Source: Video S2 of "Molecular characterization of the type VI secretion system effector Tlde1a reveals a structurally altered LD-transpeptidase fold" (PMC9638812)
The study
Tlde1a is a Salmonella Typhimurium effector that acts on peptidoglycan in the cell wall of target bacteria. The authors study its structure and change single conserved residues, then test each variant in E. coli and in enzyme assays.

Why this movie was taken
It is one of ten time-lapse movies, one for the wild-type effector and one for each of nine point variants. Here E. coli carry plasmid pBRA SP-Tlde1a C131A, in which the catalytic cysteine is replaced by alanine; a pelB signal peptide directs the protein to the periplasm. Cells sit on an LB-agarose pad with 0.2% L-arabinose, which induces expression, plus streptomycin, at 30 °C. Single panel, greyscale, 63× phase objective, no fluorescent marker mentioned. Images every 15 min for 17 h; printed clock in hours:minutes, 00:00 to 17:00. Scale bar 5 µm. The exact E. coli strain used for time-lapse is not stated.

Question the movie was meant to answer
How do cell shape, cell size, division and integrity behave over time when this variant is expressed in the periplasm?

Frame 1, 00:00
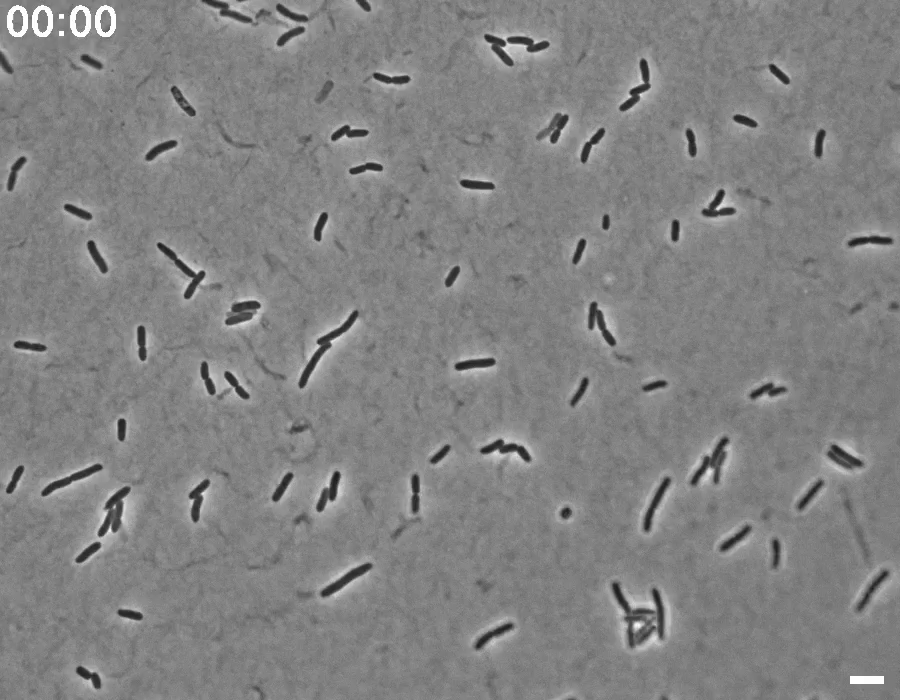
Each E. coli cell is a rod held in shape by peptidoglycan, a mesh of glycan strands cross-linked by short peptides that lies in the periplasm and resists turgor. Elongation enzymes insert new material along the side wall, while the FtsZ-organised divisome builds the septum at midcell. From other work, Tlde1a has an L,D-transpeptidase-like fold and uses a cysteine nucleophile to trim peptide stems or exchange their terminal D-alanine, which starves cross-linking of donor stems; active enzyme makes target cells swell and lyse. Here arabinose drives the C131A variant and pelB exports it through the Sec pathway, so the movie asks whether toxicity survives without the catalytic thiol.

At the start the population looks mostly healthy and already cycling. Most cells are phase-dark, straight rods about 3–5 µm long, meaning dense cytoplasm and intact envelopes, and several are pinched at midcell or lie end to end as recently divided sisters. A few rods reach 8–9 µm, probably late dividers or mildly filamentous cells. One isolated rod is pale and a few pale cells lie against dark neighbours, so these have probably lost cytoplasm; the milder paleness of cells packed into one small cluster may only be the phase halo of close neighbours. One cell is round. Induction on the pad has only begun, so these few abnormal cells are a baseline that cannot yet be assigned to the variant.

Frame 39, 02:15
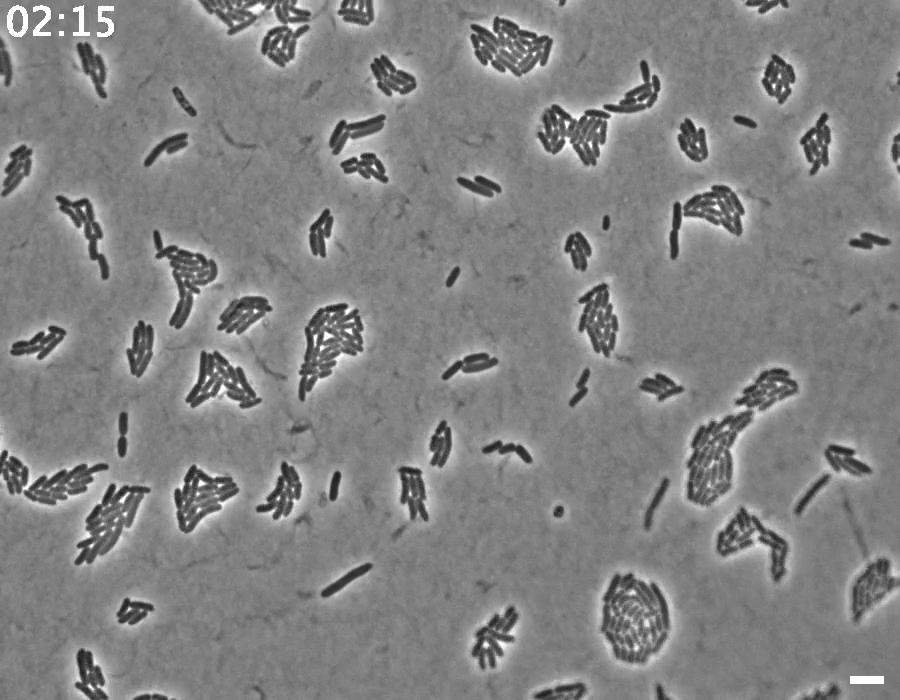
The E. coli are growing and dividing with intact walls: single rods and sister pairs have become microcolonies, most of roughly 4–15 cells and the largest, grown from the pale cluster, with several dozen. By eye, the faster lineages double about once an hour. Daughters remain short, straight rods with no bulging or general filamentation, so side-wall insertion and septation are still in balance. After separating, sisters pivot and slide alongside each other, and continued elongation packs them into aligned rafts.

That fits a C131A protein that cannot attack peptide stems, but it is not yet a test: in the companion movie, cells expressing the wild-type effector also grow normally at this clock. Toxicity could still emerge later, and nothing here shows how much protein has reached the periplasm.

A minority barely grow. The thick long rod stays at 8.8 µm, and several short rods and the round cell keep their size, so they were probably arrested or damaged before much induction. One rod toward the right edge behaves differently: it lengthens from 5.5 to about 8 µm by 01:30 without dividing, then stops and begins to shorten, perhaps losing turgor or leaking slowly. The isolated pale rod fades further, as an emptied cell would.

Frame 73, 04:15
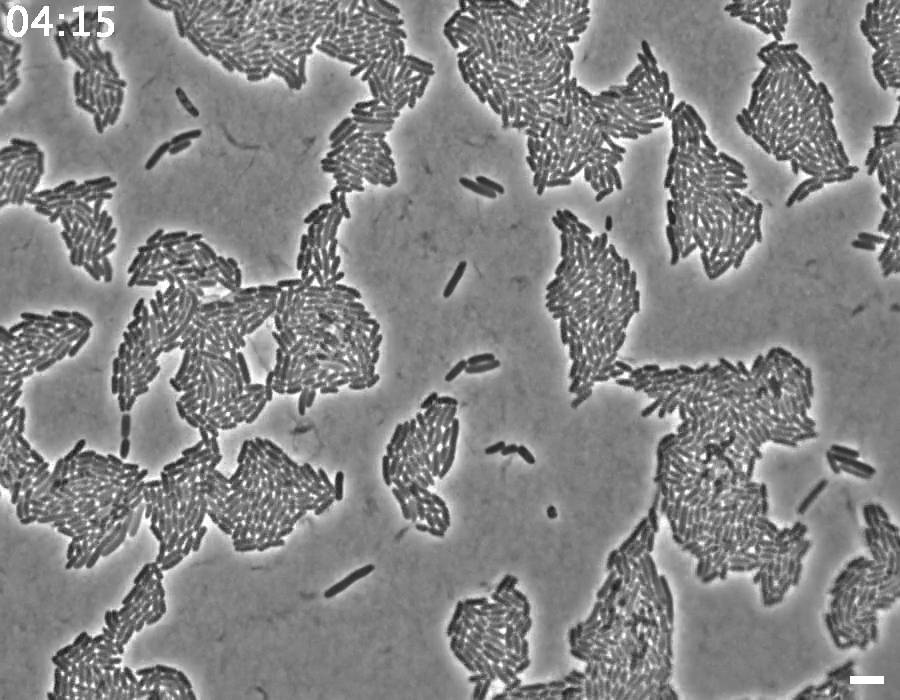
The E. coli keep elongating and dividing at close to one doubling per hour: colonies that stayed distinct cover roughly three to five times their earlier area, and many have met and fused into rafts of hundreds. Most daughters remain short, straight rods. This is the first interval that tests the variant: in the companion wild-type movie, colonies stop expanding between about 03:15 and 04:15, whereas these do not. That strengthens the case that C131A disarms the enzyme, provided the protein is made and exported.

Dark, disordered patches now appear inside the largest colonies. Growing cells there are probably compressed until some tilt or ride up into a second layer, as in other E. coli microcolonies under agarose [PMC4208374]; lysed cells would turn pale. Lysis does occur but is rare: two cells at the edge of a left-hand colony fade to pale outlines by about 03:15 while their neighbours keep dividing, and of two elongated sisters at another colony edge that have stopped dividing, one fades.

The long rod and round cell stay arrested, and several isolated cells that had divided into pairs or trios by 02:15 have not grown since. Division also fails in a few growing cells: a short isolated rod lengthens from 3.5 to 6 µm after about 03:00, and a margin cell of the small central colony goes from about 5 to 9 µm, both without dividing.

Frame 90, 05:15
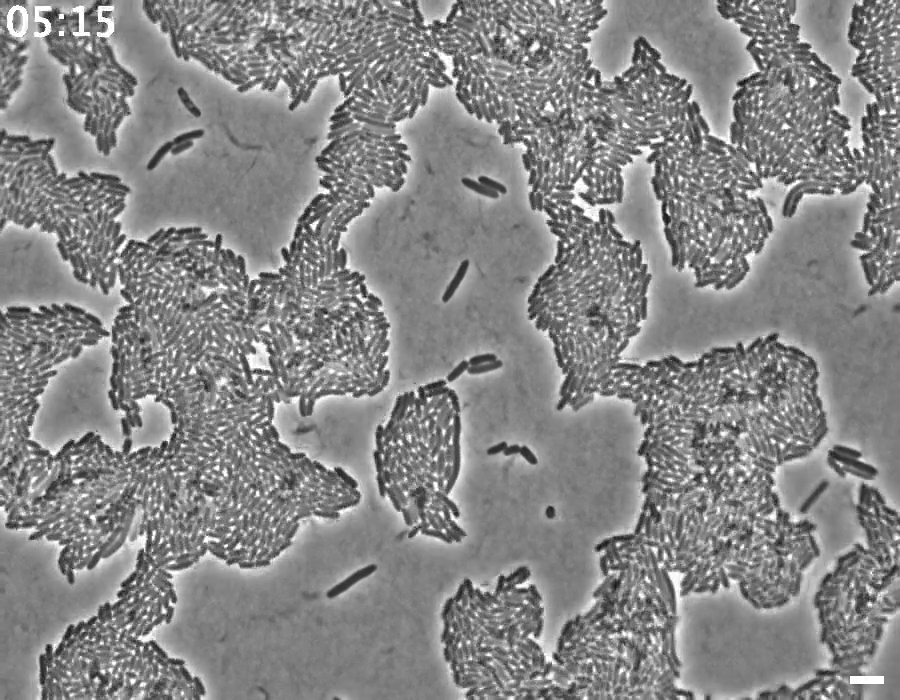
The E. coli are still growing and dividing. Their sheets gain less relative area than before, with colonies that stay distinct covering roughly 1.2–1.5 times their earlier area instead of doubling in an hour, yet the margins advance about 1.3 µm per hour, just as they have since about 01:15. Crowding explains this: as colonies enlarge and fuse, the free edge becomes a smaller share of the population, and interior growth goes into gaps and upper layers. Upper-quartile cell length in the sheet has fallen from about 3.0 µm at 02:15 to 2.2 µm, so division has probably begun to outpace elongation, as E. coli does when nutrients or oxygen run down, though tight packing makes cells look somewhat smaller. Most daughters remain slim rods without bulging, which argues against wall damage.

The disordered dark patches now arise in colonies that were flat before, starting as a few dark cells and enlarging while their neighbours keep their form. That supports stacking under compression rather than lysis.

A few cells are filamenting. A parallel pair at one colony margin lengthens from roughly 6–7 to about 10 µm without visible septa and curves into a hook; the undivided cell at the central colony's margin reaches about 11–12 µm, and the short isolated rod slows at 7 µm. Elongation without septation fits better than neighbours pushing. The long rod and round cell remain arrested.

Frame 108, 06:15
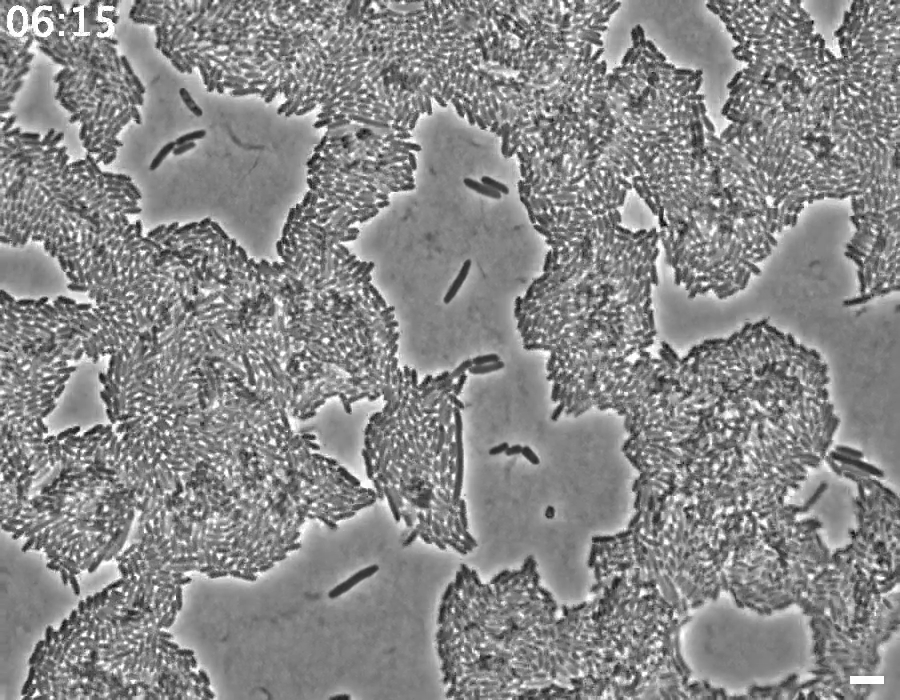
The E. coli are still growing, but more of the new mass is going into fusing and thickening sheets than into spreading. Outer margins advance little more than 1 µm, under a cell length, while pores trapped between colonies fill: a small one is gone by 05:45 and a larger bay closes by 06:15. Disordered dark texture now runs through most of the large right-hand colony. This fits continued division under lateral confinement, with pressure tilting cells or pushing them into upper layers. Nutrient or oxygen limitation may contribute, but the margin is as fast as an hour ago and piling hides the true growth rate.

Most cells at the margins remain slim, short and phase-dark, so over six hours on arabinose still gives no general swelling or lysis. The contrast is now plain: in the companion movie, wild-type-expressing cells at this clock are long, thickened and no longer spreading. A few filaments persist here. The one on the central colony's margin grows to about 13 µm without dividing, and a long, pale, curved cell in a colony cleft stays undivided beside its faded sister; it may be partly emptied. These are exceptions.

The isolated long rod and several pairs remain inert even as neighbouring sheets approach. The round cell now shows a pale centre, perhaps losing density, although a focus shift could do the same.

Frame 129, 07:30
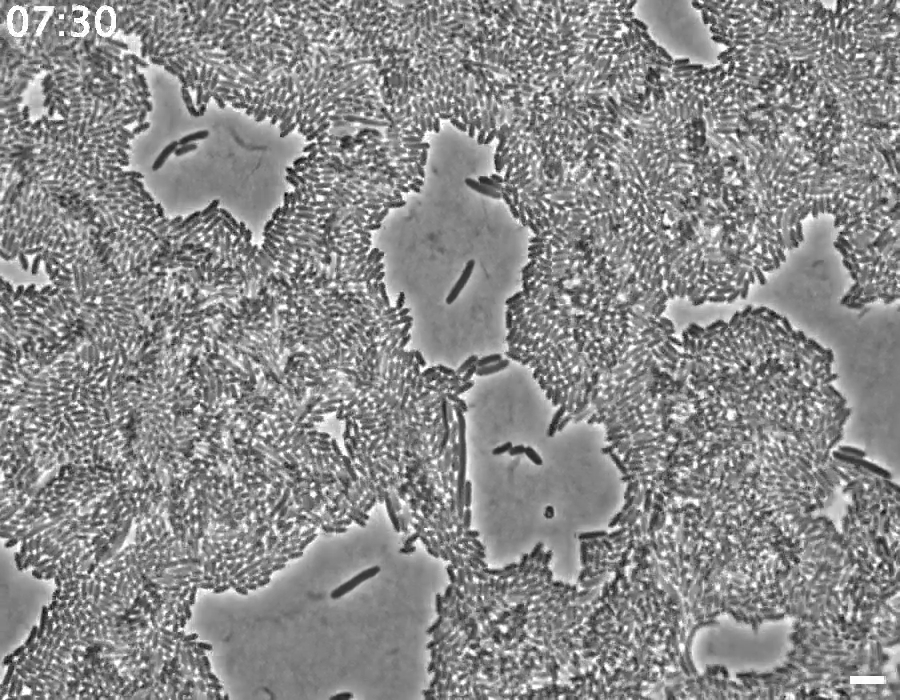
The E. coli are still adding cells, and growth now mainly completes the sheet. Margins of the larger gaps advance only about 1–2 µm in 75 minutes, the same speed as before, while narrow pores shrink and several close. Cells in the sheet remain short, many near 2 µm, but hardly shorter than at 06:15: most of the shortening is already over, and elongation and division are again roughly in step. Small cells fit the reductive division E. coli shows on approach to stationary phase [PMC4717247], probably as nutrients or oxygen run down. Blocked septation in most cells would give the opposite, and weakened walls would bulge.

Many margin cells now point into the gaps, probably turned as crowded neighbours push towards free space. Part of the left sheet looks more even than before, perhaps because shorter cells repack or the upper layer spreads.

The long, smooth cell beside the central gap is a filament of about 14 µm; a few normal short cells now lie in a row along its gap side. Another long dark rod, in the small group at the right edge, lengthens from about 8 to 9 µm without dividing. The isolated rods stay the same length; one pair is reached by the advancing margin without visibly growing. The round cell remains small, neither swelling nor bursting.

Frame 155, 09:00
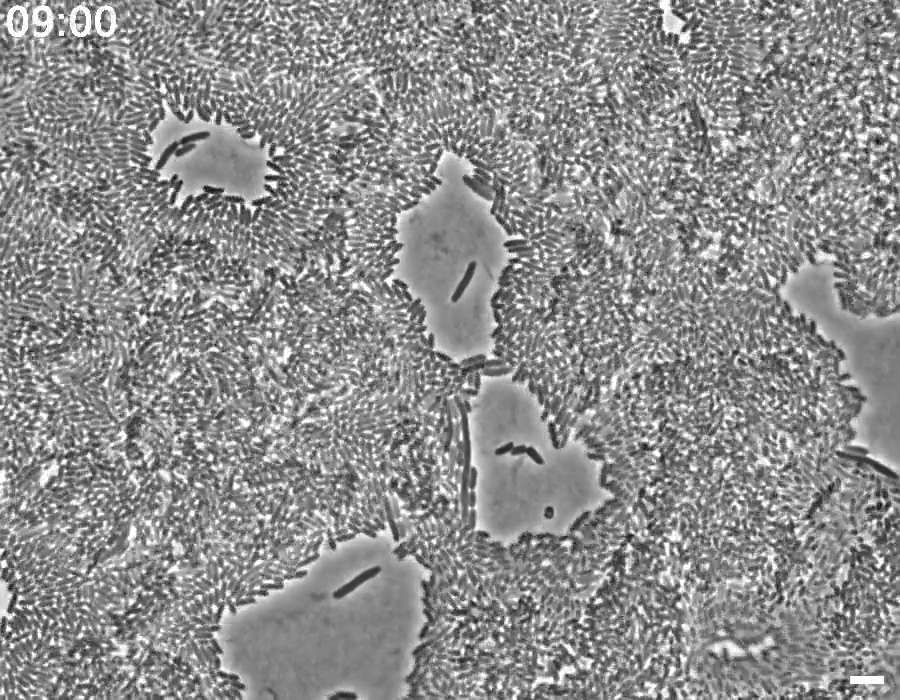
The E. coli are still adding cells, though slowly, and the new mass mainly closes the remaining space. Most broad gap margins advance about 1–2.5 µm in 90 minutes, whereas the narrow channel between the right-hand sheets seals progressively by about 08:30. Narrow necks fill from both sides, so they vanish first. Margin cells are still short, dark rods, many pointing into the gaps, consistent with growth pressure behind them and with walls that hold turgor after nine hours on arabinose.

Along one earlier-closed pore a dark streak appears by 08:45, probably cells tilting or stacking as the two fronts press together. The lower-right pore fills late, and cells around it turn grey and low in contrast; a spreading layer at another focal height is likelier than lysis, since no bulging precedes it.

The filament beside the central gap is unbroken and reaches about 15 µm; the visible breaks belong to the row of short cells on its gap side. Its edge moves about 1 µm at most while neighbouring margins advance, so it may act as a partial barrier. The long rod at the right edge also keeps lengthening undivided, to nearly 10 µm, without bulging, so wall growth continues there while septation fails. The isolated rods and round cell stay unchanged.

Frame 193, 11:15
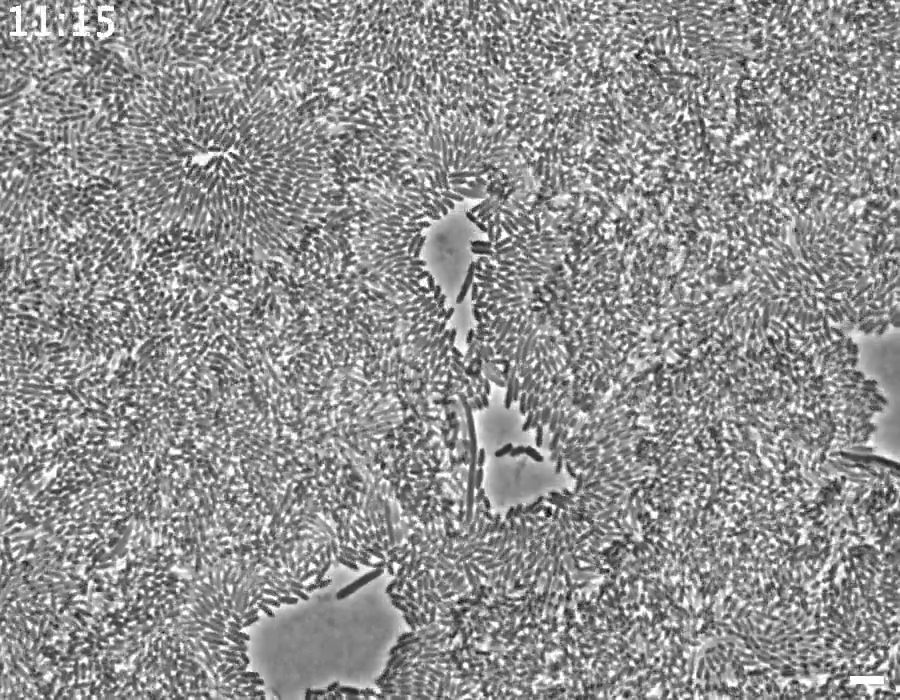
The E. coli sheet is still closing its remaining gaps, at about the same slow pace: most broad margins advance roughly 2.5–4.5 µm in 135 minutes. Continued growth probably supplies much of the push, but stacked cells may also be settling into free space, as the sheet looks more even and the dark patches are less distinct.

The upper-left gap shrinks to a slit ringed by radially aligned rods. Flow converging on a shrinking hole squeezes cells around its rim and stretches the layer toward its centre, which would probably turn rods inward. Those rods lie flat, slim and unswollen, so walls still hold after eleven hours on arabinose.

Arrested cells are moved only passively. The margin pushes and turns the upper-left rods from about 10:00 and encloses them by about 10:45; it reaches the round cell near 10:00, without obvious bursting, and the undivided rod in the upper central gap by 11:15. The zigzag chain stays in open space. The long filament, still smooth and unbroken, holds its side of the central gap while the other margins advance, supporting a barrier; the short cells beside it lie in the open gap.

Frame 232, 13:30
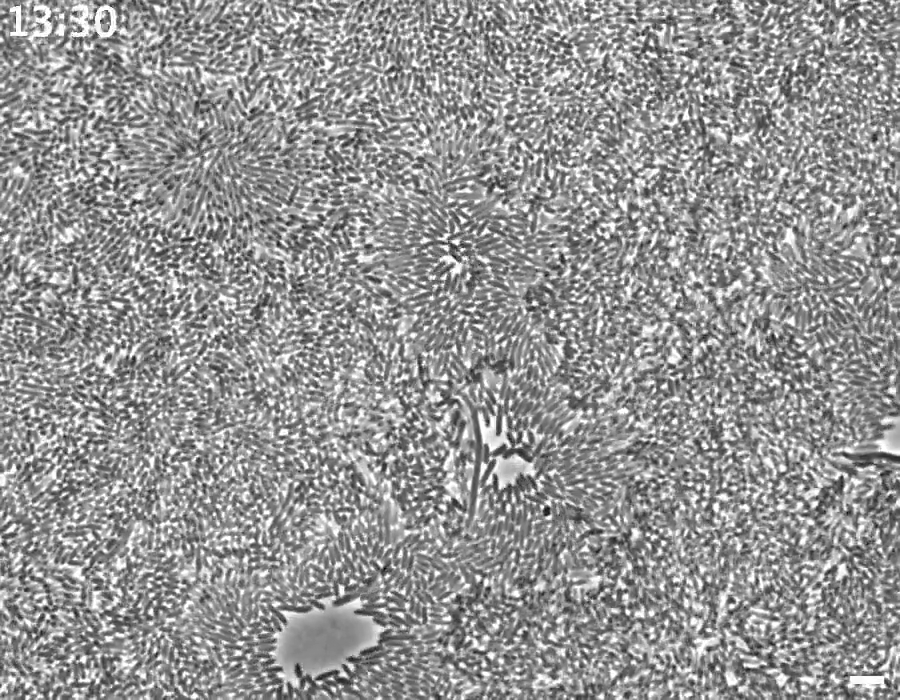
The E. coli sheet is still filling its remaining space at about the same pace: margins of the lower gap advance roughly 4 µm from each side in 135 minutes. The upper-left slit is sealed by about 12:00, and the upper central gap pinches off its neck and shrinks to a few cell widths. That gap now also gains a ring of inward-pointing rods, and rods facing the central gap begin to fan towards it, supporting converging flow as the cause. The upper-left ring keeps its radial order for at least 90 minutes after closure, so crowding probably locks the pattern in; some darker cells at its centre may have tilted once opposing fronts met.

Margin rods remain slim and short without bulging, so walls are holding turgor after more than thirteen hours on arabinose. Stacking obscures individual cells elsewhere, so occasional lysis could be missed.

The long dark rod in the lower gap does not lengthen; the arriving margin pivots it a few degrees and begins to cover it. The zigzag chain is now touched by the front but barely shifts. The long filament still holds its side while the opposite front advances about 6 µm, further supporting a barrier.

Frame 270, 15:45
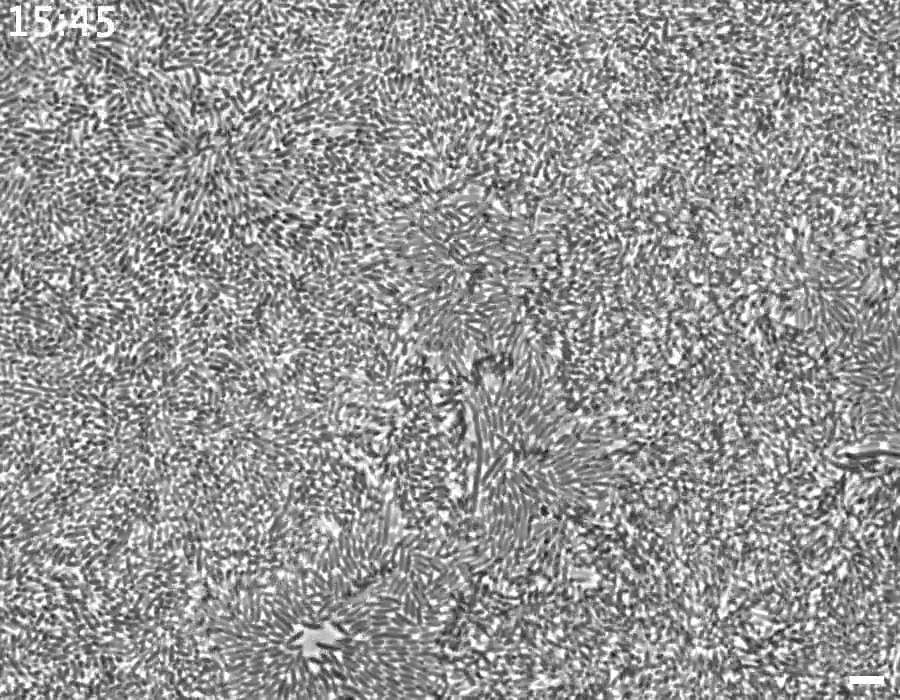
The E. coli sheet is now nearly continuous, and its rods still move into free space at about the same pace: margins of the lower gap advance roughly 3–4 µm per side in 135 minutes, leaving an opening about 6 µm across. The upper central pore seals by about 14:15, and the gap beside the long filament narrows to chinks before closing after about 15:15. Slow growth or relaxation of stacked cells could each supply this push.

A wide ring of inward-pointing rods now surrounds the lower gap, and a fan of rods radiates from the closing central gap, so every large hole has drawn its neighbours inward. Around the sealed upper central pore, the innermost rods keep their radial order while those farther out lose some of it; the upper-left rosette persists. Converging flow probably makes the pattern, and crowding then holds much of it.

Readable rods remain slim and unswollen after nearly sixteen hours on arabinose, with no wave of lysis. The sheet covers the long arrested rod of the lower gap, which turns grey beneath its neighbours. The long filament stays smooth and unbroken; it neither lengthens visibly nor shifts much as cells pack against it.

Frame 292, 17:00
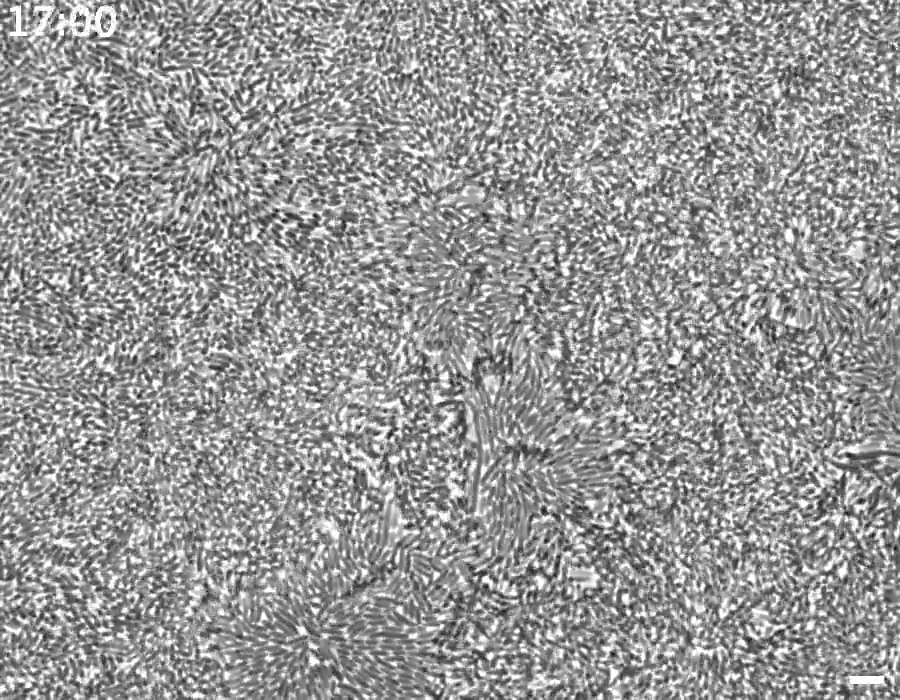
The E. coli sheet closes its last sizeable opening: rods around the lower gap converge until the 6 µm hole is broken into slivers by about 16:15, and only cell-sized chinks remain at 17:00. The inward-pointing ring persists as a rosette, like those at the upper-left, upper central and central gaps, though the upper-left one is less ordered by 17:00. Crowded rods probably have little room to reorient once flow stops. Elsewhere the layer barely rearranges, so slow growth or settling of stacked cells could have supplied this small push.

Beside the long filament, a row of dark cells strengthens along the recently closed slit, next to the buried zigzag chain, again suggesting that meeting fronts tilt or stack rods. The filament itself neither bursts nor visibly lengthens.

Readable rods are still short, slim and intact after seventeen hours on arabinose. Sustained growth and division, without general swelling or lysis, fit C131A being non-toxic and the catalytic cysteine being required. The companion wild-type movie gives the contrast: there cells stop spreading by about 04:15, balloon over the next hours and are mostly ruptured remnants by 13:30. The conclusion still needs proof that C131A is made and exported, and stacking could hide rare lysis.

